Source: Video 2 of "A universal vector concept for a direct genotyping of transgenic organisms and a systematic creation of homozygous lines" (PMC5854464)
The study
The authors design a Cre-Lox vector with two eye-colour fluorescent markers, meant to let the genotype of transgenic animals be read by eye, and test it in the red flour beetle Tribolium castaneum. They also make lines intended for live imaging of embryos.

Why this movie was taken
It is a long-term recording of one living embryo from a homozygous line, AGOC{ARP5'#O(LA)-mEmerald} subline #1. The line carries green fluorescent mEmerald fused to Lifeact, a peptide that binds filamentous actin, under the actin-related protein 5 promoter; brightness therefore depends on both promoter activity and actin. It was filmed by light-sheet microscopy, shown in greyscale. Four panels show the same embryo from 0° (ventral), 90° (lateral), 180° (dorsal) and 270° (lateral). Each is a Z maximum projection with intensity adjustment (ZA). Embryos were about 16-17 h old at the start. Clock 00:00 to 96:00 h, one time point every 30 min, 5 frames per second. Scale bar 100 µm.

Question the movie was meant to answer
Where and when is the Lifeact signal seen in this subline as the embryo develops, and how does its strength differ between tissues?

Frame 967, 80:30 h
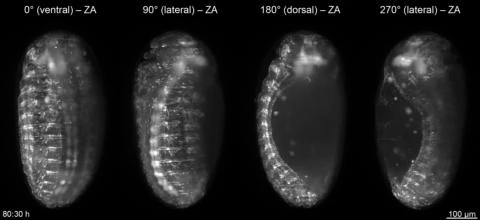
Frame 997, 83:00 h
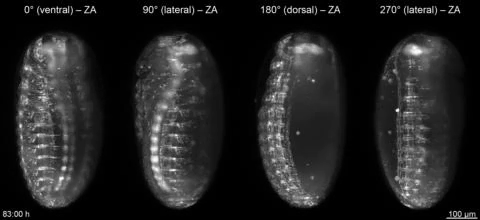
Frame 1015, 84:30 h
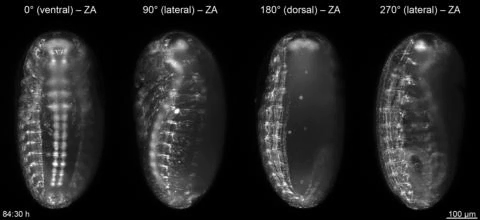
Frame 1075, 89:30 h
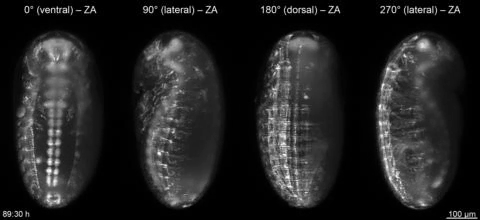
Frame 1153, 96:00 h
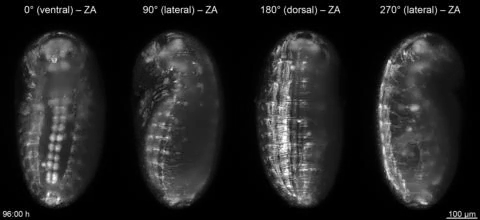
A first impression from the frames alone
Fine crossed-fibre network spreads over dorsal yolk from the posterior, before the coarse segmental grid. Seen: at 85:00 most dorsal yolk is bare. At 85:30 a fine orthogonal mesh appears beside one flank edge, and it passes mid-trunk by 87:00-87:30. A coarser segmental grid joins it later. Inference: the finer pitch and different timing suggest visceral muscle enclosing the midgut instead of body wall. If so, Lifeact reports gut closure and body closure as two separable fronts in one live embryo.

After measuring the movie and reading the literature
Crossed actin fibres appear as beetle back closes
In one beetle embryo, crossed actin texture fills the bare back from rear to front as its two sides meet, but the movie cannot show that this is gut muscle closing separately from the body wall.

The test that would decide this, optical sections showing whether the fine fibres lie below the body wall, could not be run: only maximum projections were available. Of the tests that could be run, finer spacing came out against the first reader's interpretation and earlier timing did not repeat in the second embryo.

What is seen, in one embryo: the dorsal yolk is smooth until 85:00; crossed texture then appears posteriorly from about 85:30, reaches mid-trunk at 86:30-87:00 and the front of the gap at about 87-89.5 h. Crossed texture also appears at closure in the one other movie that covers this stage, Video 3.

Timing gives the reading its best support. In Video 2 fine texture precedes coarse banding by more than 0.5 h in 5 of 9 trunk rows, while a planted simultaneous rise gives at most 0.35 h. But anterior rows show little or no lead, or the reverse order with narrower windows, and in Video 3 only 6 of 25 windows show such a lead while 7 of 25 show coarse first.

Other measurements weaken it. The texture comes in from both sides: a right-hand edge moves medially from 84.5 h while the left edge advances. Its spacing overlaps that of the right flank margin before closure, with a counter that recovers planted pitches down to 10.8 um. The earliest frames are partly shaped by compression blocks. The pattern at 85.5-86.5 h cannot be matched between time points even with wide shifts, and becomes stable only around 87.5 h. That last result also limits my own account, since I cannot follow flank fibres into the gap.

My explanation, about 60%, is ordinary dorsal closure: converging flanks with longitudinal and transverse actin, possibly preceded by amniotic puncta. These features are published for Tribolium in PMC3828757. Layer and cause are inferred. Gut muscle stays possible, about 15-18%: fine crossed lines persist between segment bands at 87.5-88.5 h, and fly midgut muscle forms an orthogonal net as it spreads dorsally.

The paper's text passages do not mention the mesh; Figure 4C shows the grid after closure, without comment, and the imaging metadata give 2.58 um planes that could settle depth.

What is left as new is small: a live timing of this texture in one embryo. No claim is made for the line or species. Verdict: real appearance of crossed actin texture at closure; two separable fronts not supported.

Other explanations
1. Midgut visceral muscle closing ahead of the body wall: about 18%. Needs (i) a layer below the segmental grid: not testable here; (ii) finer pitch: came out against (control); (iii) an earlier front: in 5 of 9 rows in Video 2, not repeated in Video 3; (iv) tissue marker: not available. FOR besides (iii): orthogonal geometry, lines between coarse bands, fine dorsoventral stripes in the 270° view.
2. Amniotic F-actin puncta before final closure: about 15% as main cause of the 85.5-86.5 h signal. FOR: scattered dots ahead of the edges, no frame-to-frame persistence then, published puncta stage. AGAINST: the stable lattice from 87.5 h.
3. Video compression or striping alone: about 5%. FOR: block-aligned gradients at 85.5-86.0 h. AGAINST: alignment fades as texture strengthens; texture persists at r 0.69-0.84 from 87.5 h; figure 4C shows dorsal fibres.
4. Display or focus change: about 2%. Bare anterior yolk stays smooth in the same frames.

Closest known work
Nearest: PMC3828757 (passages opened), Tribolium dorsal closure. Same: flanks meet at the dorsal midline, transverse epidermal actin, longitudinal cardioblast actin, amniotic puncta. Differs: F-actin in confocal images; final zippering at several AP points. Left as new: only a live Lifeact timing of this texture in one embryo, with a fine-before-coarse order that did not repeat.
PMC10508689 (passages opened): Drosophila midgut muscles form an orthogonal net while spreading dorsoventrally; same geometry as rival 1, different species.
PMC6469413 (passages opened): orthogonal midgut muscle in adult Drosophila; Tribolium work is on somatic muscle.
PMC4117572 (passages opened): live Tribolium enhancer traps through dorsal closure; no visceral mesh in passages read.
PMC4786423 (passages opened): amnion/serosa withdrawal; nothing relevant to gut or muscle found.
PMC12705995 (passages opened): 50 Tribolium light-sheet datasets, including actin and Lifeact lines; could test this.
PMC12538966 (passages opened): extraembryonic contraction waves; different phenomenon.

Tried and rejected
One-sided front: rejected, both edges advance. Permissive onset map gave onsets too early; replaced by strict persistence. Narrow timing windows were repeated with wider windows, a Video 3 comparison and a planted simultaneous control. Small-shift registration was repeated with shifts up to 12 px; the early steps still do not register. Autocorrelation pitch gave mainly 12-16 and 6-8 px peaks, not informative about layer. Orientation fractions fluctuate and are near isotropic at 86.0 h; they do not independently confirm an orthogonal mesh then. The hazy body at lower right in the 180° view is probably the gut loop seen at 270°, inferred from position. Script in a check failed after its scale-bar output.

